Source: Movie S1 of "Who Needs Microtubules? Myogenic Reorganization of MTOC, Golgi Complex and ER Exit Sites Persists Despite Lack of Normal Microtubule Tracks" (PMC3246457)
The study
The authors use the mouse skeletal muscle cell line C2, which grows as single undifferentiated myoblasts and can be switched to fusion medium to differentiate into multinucleated myotubes. They study how the microtubule-organizing center, microtubules, Golgi complex and ER exit sites are arranged before and after differentiation, with and without drugs that alter microtubules.

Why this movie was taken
Microtubules are too dense in unperturbed cells for their origins to be traced easily, so the authors filmed a marker of growing ends. This is the undifferentiated cell, for comparison with a myotube filmed in the same way. The myoblast was transfected with EB3-GFP (shown in grey), a tagged protein that binds the plus ends of microtubules, and imaged one day later with no drug. Single panel; live confocal imaging at 37°C with a 63× objective, one frame per second, with the clock printed from 0 to 170 sec. Images were Kalman filtered. No scale bar is visible.

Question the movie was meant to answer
In an unperturbed myoblast, where do EB3-GFP puncta appear, and how do they move?

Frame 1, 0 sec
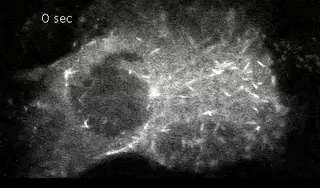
This undifferentiated myoblast is keeping a dynamic microtubule network, and EB3-GFP marks the part of it that is growing. EB3 binds the freshly polymerized, GTP-cap region at a microtubule's plus end and falls off as the lattice matures or growth stops, so each short streak should be one elongating end, while older microtubules stay largely unseen. In most proliferating mammalian cells, γ-tubulin complexes at a centrosome beside the nucleus nucleate microtubules whose plus ends grow outward; in muscle differentiation, other work shows these nucleating proteins moving to the nuclear envelope. The movie tests where growth starts in the myoblast, to compare with a myotube.

The nucleus excludes most of the EB3-GFP and appears as a dark oval, and the brightest compact focus lies against its side facing the broad cytoplasm. That is probably the centrosome, where many young plus ends would crowd together. Many ends already populate the broad cytoplasm out to the cell margin, several aligned roughly radially with the focus and others oblique. Smaller bright spots at the far nuclear edge, and a band along the concave cell border, could be ends on curving or bundled microtubules or additional nucleation sites. A single frame cannot give direction, and frame averaging may lengthen the streaks.

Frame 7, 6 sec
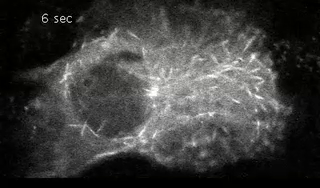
Microtubule plus ends are elongating mostly away from the juxtanuclear focus, giving the direction the first frame could not. In the broad cytoplasm, one end midway to the margin advances obliquely outward by roughly an eighth of the nuclear width; for a typical nucleus that is a few tenths of a micrometre per second, usual for EB-tracked growth. Other ends also push marginward, and one near the edge dims, perhaps through catastrophe, pausing or leaving focus.

The focus brightens and short streaks now fan from it, including some toward the nucleus, strengthening the case for a centrosome nucleating new microtubules. Its γ-tubulin is not labelled, however, and comets could be entering the focal plane there.

The bright spot at the far lower nuclear edge opens into several diverging arms. This could be a minor, non-centrosomal nucleation site at the nuclear envelope, or several microtubules crossing as they bend round the nucleus.

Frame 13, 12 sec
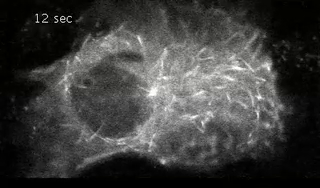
Growing plus ends continue to leave the juxtanuclear focus, and near the cell margin several now turn instead of running straight out. The focus stays bright and in place while a streak beside it extends away along the nucleus-facing cytoplasm, as expected if a centrosome keeps nucleating microtubules. In the outer cytoplasm, one end advances steadily along a curve and joins the path of another already running parallel to the margin. Such turning probably reflects microtubules deflected by cortical actin or guided along existing microtubules; neither is labelled, and frame averaging may leave trails that exaggerate the shared track.

At the far lower nuclear edge, the spot disperses as its three arms move apart: one away from the nucleus, one downward and one along the nuclear rim. Ends leaving together from one point do not look like a simple crossing, but no further end follows them. A brief burst of local nucleation and a small bundle splaying as it emerges from over or under the nucleus both remain possible. The second is supported by another end that now crosses this rim from over the nucleus, so some far-side ends can arrive that way.

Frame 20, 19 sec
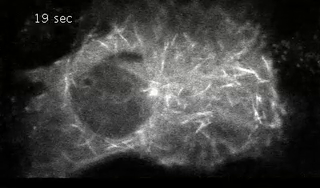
Growing plus ends in the outer myoblast cytoplasm now overlap into long bent lines that are really several microtubules. Near the margin, one end advances obliquely outward until its tip meets a short streak that was already pointing at the cell edge; a brighter end behind it closes the gap, so the three together look like one bent track. Below them, other ends elongate parallel to the border and converge, which fits cortical deflection or guidance along existing microtubules, though frame averaging helps fuse neighbouring comets.

The juxtanuclear focus stays in place as short streaks change around it, and an end partway to the margin keeps moving outward, consistent with continued centrosomal nucleation.

Not all signal travels: a hooked structure between focus and margin changes shape but barely moves. It may be EB3-GFP on the lattice of bundled microtubules, which high expression can cause, or successive ends using one track. At the lower nuclear edge, streaks now cross without a persistent source, favouring passing microtubules.

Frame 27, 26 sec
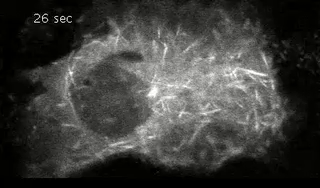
Growing plus ends keep spreading from the juxtanuclear focus. One elongates toward the upper margin, covering roughly a fifth of the nuclear width in seven seconds, while fresh streaks extend from the fixed focus toward the broad cytoplasm. This fits a centrosome that keeps nucleating while its earlier microtubules lengthen.

Near the margin, the composite bent line comes apart. The bright trailing end pushes almost straight to the cell edge, while the end ahead of it continues obliquely below and fades. These neighbours therefore overlapped in projection more than they shared a track, although loose bundling over a short stretch is possible.

The hooked structure also needs revising. It opens into a streak lengthening obliquely toward the lower border, partly back toward the nucleus, which favours a growing end on a curved microtubule over static lattice-bound EB3-GFP. A non-radial direction therefore need not imply a separate nucleation site. Around the far nuclear side, streaks still run along the rim without forming a lasting source.

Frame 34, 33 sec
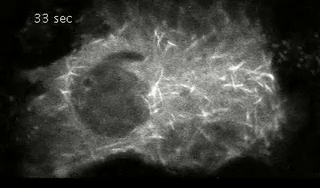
The juxtanuclear focus sends out a fresh set of growing plus ends while staying in place. Over these seven seconds the compact focus opens into a spray, with one streak lengthening toward the upper margin, others running down along the nuclear rim, and one arcing into the broad cytoplasm. Repeated departures in several directions from one fixed place are what a nucleating centrosome should produce.

At the cell edge, the bright end I described as pushing straight out reaches the border and hooks along it as its trail fades. It probably bends against the cortex, where growth continues sideways instead of stopping at once. Further in, short ends meet at star- and T-shaped junctions; one streak lengthens sideways across the radial direction, so these are more likely crossings than new sources.

On the far nuclear side, the bright spot now has several arms, and one lengthens outward, away from the nucleus. That reopens the possibility of a minor nucleation site there, but crossing microtubules remain plausible unless ends repeatedly emerge.

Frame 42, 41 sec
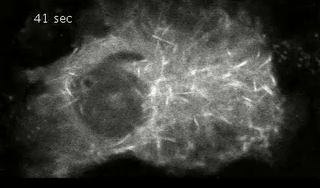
The apparent microtubule junctions in the outer cytoplasm are coming apart, as expected of crossing plus ends rather than nucleation sites. The T-shaped one near the margin loses its arms and blurs, while the streak above it becomes a single end pointing toward the upper margin. Nearer the nucleus, another star gives way to a short streak and an oblique one beyond it, with no repeated emergence.

On the far nuclear side, the outward arm first lengthens away from the rim, by roughly a tenth of the nuclear width, and only then fades, leaving a curve along the rim. At least one growing end has therefore left there, whether nucleated locally or arriving around the nucleus. The juxtanuclear focus stays in place but is less compact, its long streak toward the upper margin fading while short ones lie just outside it. Probably the last burst of ends has moved off, or some have left focus.

At the cell edge, the hooked end straightens into a short streak along the border, consistent with growth guided by the cortex. Nearby signal forms sharp kinks, perhaps buckled microtubules or overlapping ends.

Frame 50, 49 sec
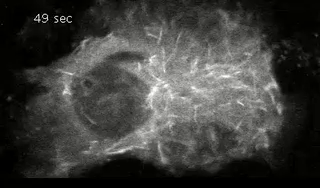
The region beside the nucleus keeps supplying growing plus ends, but it now looks broader than a point. Its signal has opened into arcs around a dimmer centre, with streaks leaving toward the nucleus's upper side. A separate end in the cytoplasm above lengthens toward the upper margin, and another reaches the lower border. This still fits centrosomal nucleation, though microtubules could also be starting from, or bending around, a neighbouring organelle such as the Golgi, which is unlabelled.

At the outer margin, part of the kinked signal I thought might be buckled proves to be an end growing sideways, parallel to the edge, before fading. A curved end nearby also lengthens toward the upper edge and then fades, through catastrophe, pausing or leaving focus. Ends at the border extend along it, again suggesting cortical deflection.

Another end traces the nuclear rim, and on the far side a second streak grows outward from close to where the last one left. Two departures from one stretch of rim keep a minor source possible there, but it could equally be where microtubules rounding the nucleus emerge.

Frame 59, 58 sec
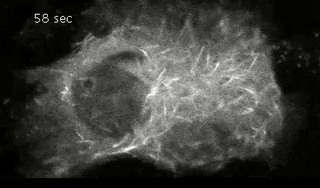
Growing plus ends keep advancing through the outer cytoplasm, and their directions now diverge more clearly. Two ends push obliquely outward toward the cell edge; the upper one's path bends down into an arc, and the lower one, having moved roughly an eighth of the nuclear width in nine seconds, brightens where it meets another curved track. Several ends meanwhile elongate toward the upper margin, one of them newly visible near the outer edge. New comets this far from the nucleus need not be new microtubules: they could be rescued older ones or ends entering focus.

Beside the nucleus, the arcs around a dimmer centre collapse into an oblique spray from the same place. That weakens my suggestion of an organelle shaping them, and favours passing curved ends around a fixed source, probably the centrosome.

The ends lying along the outer border mostly fade, so cortex-guided growth there is temporary. On the far nuclear side, the spot persists, and the outward streak lengthens into the narrow far process as its trail dims.

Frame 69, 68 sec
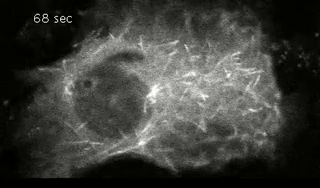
The source beside the nucleus is still launching growing plus ends, and one can be followed away from it. This end runs outward into the broad cytoplasm, covering roughly a fifth of the nuclear width in ten seconds, then slows and breaks into short irregular fragments, as if it paused or met other tracks. Meanwhile the focus condenses and brightens, and another end lengthens from it down the nuclear rim. A burst that re-forms in the same place further supports a centrosome over a passing organelle effect.

A second place brightens even more: the corner where the concave border meets the lower nucleus more than doubles its signal, where tracks from the nuclear rim and the far side meet. This may be a bundle in a narrow passage rather than a source.

Farther out, one end extends along a long arc toward the upper margin, while others converge and push down into the dim lower cytoplasm. The X and triangle they form are probably crossings, since neither sends out ends repeatedly.

A streak overlying the nucleus shifts onto its far lower rim, so some far-side ends probably arrive by passing above or below the nucleus. The bright far-side spot persists, and another streak moves outward in the far process beyond it.

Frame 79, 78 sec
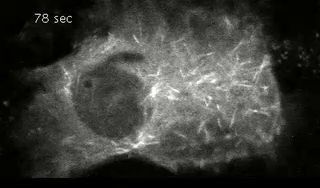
Growing plus ends are reaching the outer cell edge by shared routes while the centrosome-like focus sends out more. Near the margin, two nearly parallel ends advance toward the upper outer corner of the myoblast and close on a third track there, leaving a bright tip at the border. They probably belong to neighbouring microtubules brought together by bundling or the cell's shape. The junction shifts outward with the ends, as moving tips would make it do, rather than staying put like a nucleation site.

Another end runs down into the dim lower cytoplasm, covering roughly a sixth of the nuclear width in about eight seconds. The triangle beside it opens into separate diverging streaks, supporting the crossing interpretation.

The juxtanuclear focus stays in place as two bright streaks appear just outside it, pointing into the broad cytoplasm, consistent with another round of nucleation. The corner of the concave border stays about as bright as the focus, and two short arms now emerge from it into the lower broad cytoplasm. It is therefore a candidate second source, although microtubules coming down the nuclear rim and bending there would look the same. On the far side, the outlying streak moves on outward and leaves, while the remaining signal lies along the nuclear rim.

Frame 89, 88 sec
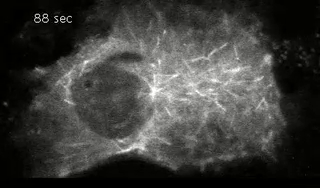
The juxtanuclear focus now resolves into an aster, the clearest sign so far that microtubules grow out from one small source. As it sharpens, one arm extends toward the upper margin and another lengthens obliquely outward by roughly a sixth of the nuclear width in about six seconds, its trail fading behind the tip. A fainter arm follows the upper nuclear rim. The streaks that lay just outside the focus travel outward, and a separate end below it moves obliquely away. This favours a nucleating centrosome over passing curved ends, although γ-tubulin is unlabelled.

At the concave border, one arm from the bright corner grows on into the lower broad cytoplasm while the corner itself dims by about a third. No second aster forms there, so a bundle fanning out is likelier than a lasting source.

In the lower cytoplasm the earlier ends fade, probably through catastrophe, pausing or leaving focus. At the upper outer corner the parallel tracks disappear but a bright spot stays put, so it was not simply the moving tips; EB3-GFP may linger there on stalled ends or in a thicker cell edge.

On the far side, streaks lengthen along the rim both toward the upper and lower nucleus, and one end starts outward from the upper rim. That could be local nucleation, but bending microtubules passing in opposite directions would look similar.

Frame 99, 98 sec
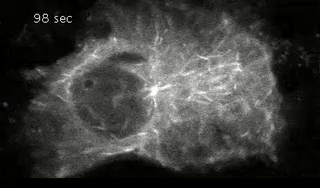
The centrosome-like focus is still firing, and its growing plus ends now line up in an outward train. The focus brightens in place as the arm toward the upper margin fades. New arms extend into the broad cytoplasm and down the nuclear rim, as expected if old ends move off while nucleation continues. Farther out, ends form a nearly radial row ending in a T-shaped junction, probably another crossing.

Near the outer margin, one end grows obliquely outward by roughly a sixth of the nuclear width in ten seconds and reaches the border. The bright spot at the upper outer corner dims by about 40% over eight seconds, then starts to recover. Fluctuation in one place fits stalled ends or a thicker, ruffling edge better than tips passing through.

Below the nucleus, a streak extends along the concave border toward the far side, a route by which focus-derived microtubules could get there. On the far side itself, two growing ends leave different parts of the nuclear rim, move outward and converge to a point beyond it. Two separate origins argue against one compact second source, but the far rim is clearly a place from which ends depart.

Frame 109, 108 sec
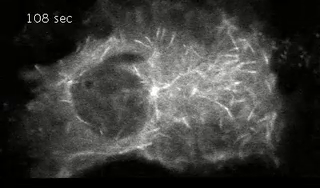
Growing plus ends now fan out to nearly every side of the myoblast while the juxtanuclear focus holds its place, as expected of a centrosome-centred array. Its arms lengthen into the broad cytoplasm and down the nuclear rim, and short, nearly parallel ends point toward the upper margin.

The T-shaped junction comes apart as a crossing should: one end grows toward the upper margin by roughly a quarter of the nuclear width in ten seconds, while two others diverge toward the outer edge. Below them, an end follows a long arc toward the lower margin, bending down as it advances. Its trail leads back to a spot in mid-cytoplasm that stays put and brightens. This could be a minor non-centrosomal source, perhaps at the Golgi, but one departing end cannot exclude overlapping microtubules.

On the far side, streaks lie along the nuclear rim, and two short ones fan outward from near a bright spot on its upper part. With earlier departures from this stretch, that spot is now a credible minor source, though ends rounding the nucleus and splaying there are not excluded. Signal along the concave border extends farther toward the far side, showing one such route.

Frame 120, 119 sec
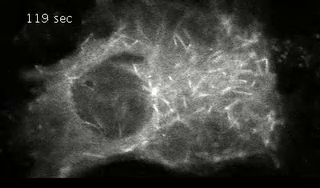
The juxtanuclear focus keeps nucleating, while the possible second source in mid-cytoplasm breaks up. At the focus, the long arm into the broad cytoplasm fades as new growing ends extend obliquely toward the lower cytoplasm and down the nuclear rim, all sharing the same fixed origin. The mid-cytoplasm spot instead lengthens, dims and separates into differently angled streaks, so overlapping microtubules now look likelier there than the Golgi source I suggested.

The end on the long arc reaches a crossing within about four seconds, then barely advances and fades, probably by pausing or catastrophe. Above it, another end still elongates outward by about a seventh of the nuclear width in seven seconds, so stopping is local to individual microtubules.

At the outer margin, an end growing outward meets a streak already lying along the border. The resulting right angle is therefore probably two microtubules, not one sharply bent. On the far rim, the two outward streaks lengthen for several seconds before fading, so both were growing ends moving away from the nucleus, and their shared bright spot dims with them. The concave-border signal thins without clearly advancing that way.

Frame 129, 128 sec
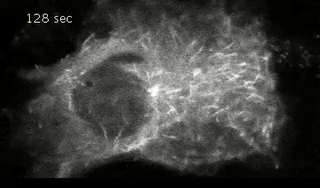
The myoblast keeps sending growing plus ends out from the juxtanuclear focus, while individual ends farther out elongate and stall independently. The focus stays fixed and brightens; its oblique arms dim as a new streak lengthens into the broad cytoplasm, probably from another round of nucleation.

Near the outer edge, one of two neighbouring ends advances by about a fifth of the nuclear width in five seconds, then slows. The other barely moves, stays bright at its tip and then disperses, as after a pause or catastrophe. Another end meanwhile grows steadily toward the upper margin.

In mid-cytoplasm, a compact spot brightens over about four seconds without sending out arms. An end growing steeply through the focal plane or overlapping ends could explain it, so it is not yet a second source.

Two streaks overlying the lower nucleus shift toward its rim and the concave border, so microtubules do pass above or below the nucleus. On the far side, another end starts outward from the upper rim, shortly after signal reaches that point from over the nucleus. This departure at least is probably such an arrival, not local nucleation.

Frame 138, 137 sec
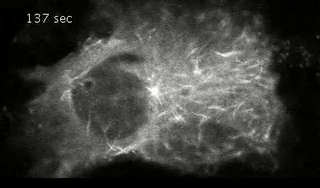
The mid-cytoplasm spot now looks like a somewhat better candidate for a second source. It stays put for the whole interval, turns star-shaped, then sends one arm toward the upper margin over about four seconds, so my remark that it had no arms no longer holds. One arm could still be a single microtubule bending up through the focal plane, or another passing over it; repeated departures would be needed to argue for nucleation. The juxtanuclear focus stays fixed and star-shaped as its streak into the broad cytoplasm fades, and remains the dominant source.

Over the lower nucleus, two growing ends converge into a V, reach the rim and spread along the concave border, where they cross. Another follows over the far half of the nucleus. Such a crossing, caught in isolation, would resemble an aster, but here its arms arrive from elsewhere.

Near the upper outer cytoplasm, a straight streak lengthens and bows, perhaps a microtubule buckling under load or two ends meeting. A curved array at the outer edge forms, then fades.

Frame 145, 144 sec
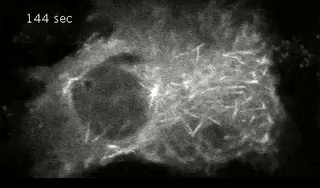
The possible second source in mid-cytoplasm dissolves, leaving the juxtanuclear focus as the dominant persistent one. The arm I described at that spot moves off toward the upper margin as a single growing end, while the spot fades within about three seconds. That favours one microtubule bending through the focal plane, or overlapping ends, over repeated nucleation. The focus stays put and stretches along the nuclear rim, with one arm reaching over the nucleus and another pointing down its side, consistent with continued nucleation.

In the lower cytoplasm, two ends grow toward each other and their tips meet in a V; the one from the nuclear side covers roughly a fifth of the nuclear width in seven seconds. This corner therefore forms by convergence, not by emission from a shared origin.

The bowed streak near the upper outer edge opens into a fork, so two ends now seem likelier than buckling. At the concave border, growth extends toward the far side. The far rim brightens along its upper part, but no end moves clearly outward from it in these seven seconds.

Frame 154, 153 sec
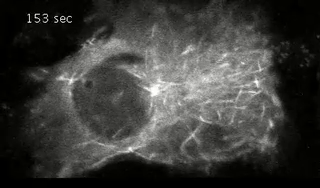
Two growing plus ends that met in a V in the lower cytoplasm continue past each other, so microtubules here cross without their tips stopping one another. The V becomes an X within about four seconds; the arm heading back toward the nuclear side then lengthens by roughly a fifth of the nuclear width and curves downward. The X is star-like, yet its arms came from elsewhere.

The juxtanuclear focus brightens in place, with new arms into the broad cytoplasm and along the upper nuclear rim, consistent with continued centrosomal nucleation. Near the outer edge, an end that arrived sideways stays as a bright spot joined by a steeper streak, probably a stalled tip overlapped by another.

The far-rim spot again extends an outward arm, with separate streaks beyond it. Minor local nucleation is possible, but so are microtubules arriving around the nucleus, since a bright band along the upper rim leads into this spot. At the concave border, long tracks cross at a bright node and one extends toward the far side, keeping that route plausible.

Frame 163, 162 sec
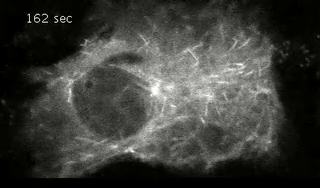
The myoblast's growing array is turning over near the outer edge, where older tracks fade as a new set advances behind them. The long streaks there and the bright junction that joined them fade over about nine seconds, consistent with catastrophe, pausing or loss of focus. Not every end stops: just beyond the junction, signal at the cell border nearly doubles, as if one end had pushed on to the edge. Meanwhile short, nearly parallel ends become clear farther in, pointing outward, and two more push obliquely toward the upper outer corner. The juxtanuclear focus stays fixed, its arms along the upper nuclear rim persisting, as expected of a centrosome supplying such waves.

Above mid-cytoplasm, one end grows toward the upper margin and partly back toward the nucleus until it meets another streak at a sharp angle. This is another non-radial path that needs no second source. A mid-cytoplasm patch brightens as one streak lengthens below it, but a single arm cannot establish nucleation.

The X in the lower cytoplasm fades without sending out new ends. On the far side, the outward end advances by roughly a sixth of the nuclear width as its trail dims, and the spot behind it becomes a streak along the nuclear rim. That shape favours microtubules bending round the nucleus, though local nucleation is not excluded.

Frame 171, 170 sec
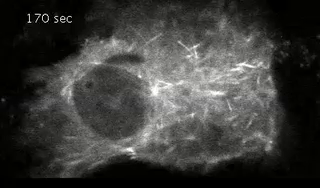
The myoblast ends the movie as it began, sending growing plus ends from one juxtanuclear focus. The arms along the upper nuclear rim fade, while new ones spread from the same place into the broad cytoplasm, as repeated centrosomal nucleation would produce.

The mid-cytoplasm patch condenses, then stretches into a streak whose tip advances outward by about a seventh of the nuclear width, so it now looks like a passing end rather than a second source. Near the upper outer margin, a bright end pushes on toward the edge with others close behind, while an end in the lower cytoplasm advances briefly, then stalls as its trail fades.

The sharp-angled pair above becomes star-like as one end keeps growing toward the upper margin and other streaks appear across its track, again probably a crossing. The far-rim spot dims without a new outward end. Across the movie, only the juxtanuclear focus launched ends in many directions from one fixed point. Single ends or pairs also left the far rim several times, so a minor source there, or a regular exit for microtubules rounding the nucleus, remains open because γ-tubulin is unlabelled.

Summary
This myoblast runs a centrosome-like microtubule array in which growth is continually renewed from one place. EB3-GFP marks only elongating plus ends. From 0 to 170 sec, one bright focus stays against the nuclear side facing the broad cytoplasm. Ends fan from it by 6 sec, it opens into a spray at 33 sec and resolves into an aster at 88 sec, and it is still sending out arms at 170 sec. Its brightness rises and falls, probably as sets of new ends form and leave.

Farther out, ends mostly advance toward the margin, commonly a sixth to a fifth of the nuclear width in 5–10 seconds; net movement was away from the focus in 67 of 71 small regions of the broad cytoplasm. Individual ends stall or fade while neighbours keep growing, as at 119–128 sec, consistent with pausing, catastrophe or loss of focus. Some turn along the cell edge (33–49 sec), bend round the nucleus, or cross and continue (144–153 sec). The array's layout therefore persisted while its growing ends turned over.

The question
The movie answers this partly. EB3-GFP puncta appear repeatedly at one juxtanuclear focus and move mainly outward into the broad cytoplasm and along the nuclear rim; 6, 33, 88, 108 and 170 sec show this best. Other puncta first become visible in mid-cytoplasm or near the edge, and some travel sideways or back toward the nucleus. Candidate sources in mid-cytoplasm (108–144 sec) dispersed without repeated departures. The far nuclear rim is different: ends left it outward in several episodes, starting with three together from its lower part (0–8 sec) and then singly or in pairs, mostly from its upper part (about 30–40, 45–60, 81–97, 103–116, 123–131 and 148–162 sec). None formed a lasting aster, and some followed signal crossing the nucleus or its rim.

A dominant centrosomal source is the best reading. In a companion movie, another C2 myoblast regrew its EB3-GFP puncta from a single aster beside the nucleus after nocodazole washout. Minor sources are still expected: in undifferentiated mouse myoblasts regrowing after cold, 49% of EB3 comets came from the centrosome and the rest from nuclear or cytoplasmic sites [PMC2788420]. Here centrosome markers are absent, comets can enter focus, and frame averaging blurs tracks.

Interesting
First, the upper far rim releases ends outward again and again. That is clear; its cause is not. It may be a weak nucleation site at the nuclear envelope, or the place where microtubules rounding the nucleus emerge into the far process; the second is somewhat likelier, with low confidence. Imaging γ-tubulin or pericentrin with EB3 would tell, as would following this rim in the first seconds of regrowth.

Second, ends reaching the margin sometimes bend and grow along it (33–49 sec). The bending is fairly certain; guidance by cortical actin is a guess. In differentiating C2C12 cells most microtubules stopped at the cortex almost at once and only about a fifth kept growing, far more when EB3 was depleted [PMC1971230], so the tagged EB3 itself could alter this behaviour. Image EB3 with an actin marker at low expression, then perturb actin or vary EB3 level.

Third, tracks recur along the concave border beneath the nucleus. Its corner became as bright as the focus (66–80 sec) and ends left it into the lower cytoplasm (about 75–92 and 106–120 sec), while others ran to the far side; tracks crossed at a bright node nearby at 137–153 sec. This narrow corridor may bundle microtubules and fan them out, or hold a minor source. Recurrence is clear, and bundling is uncertain. Fast volumetric imaging with labelled tubulin would trace each end's origin, and ablating the focus would show whether far-side comets depend on it.

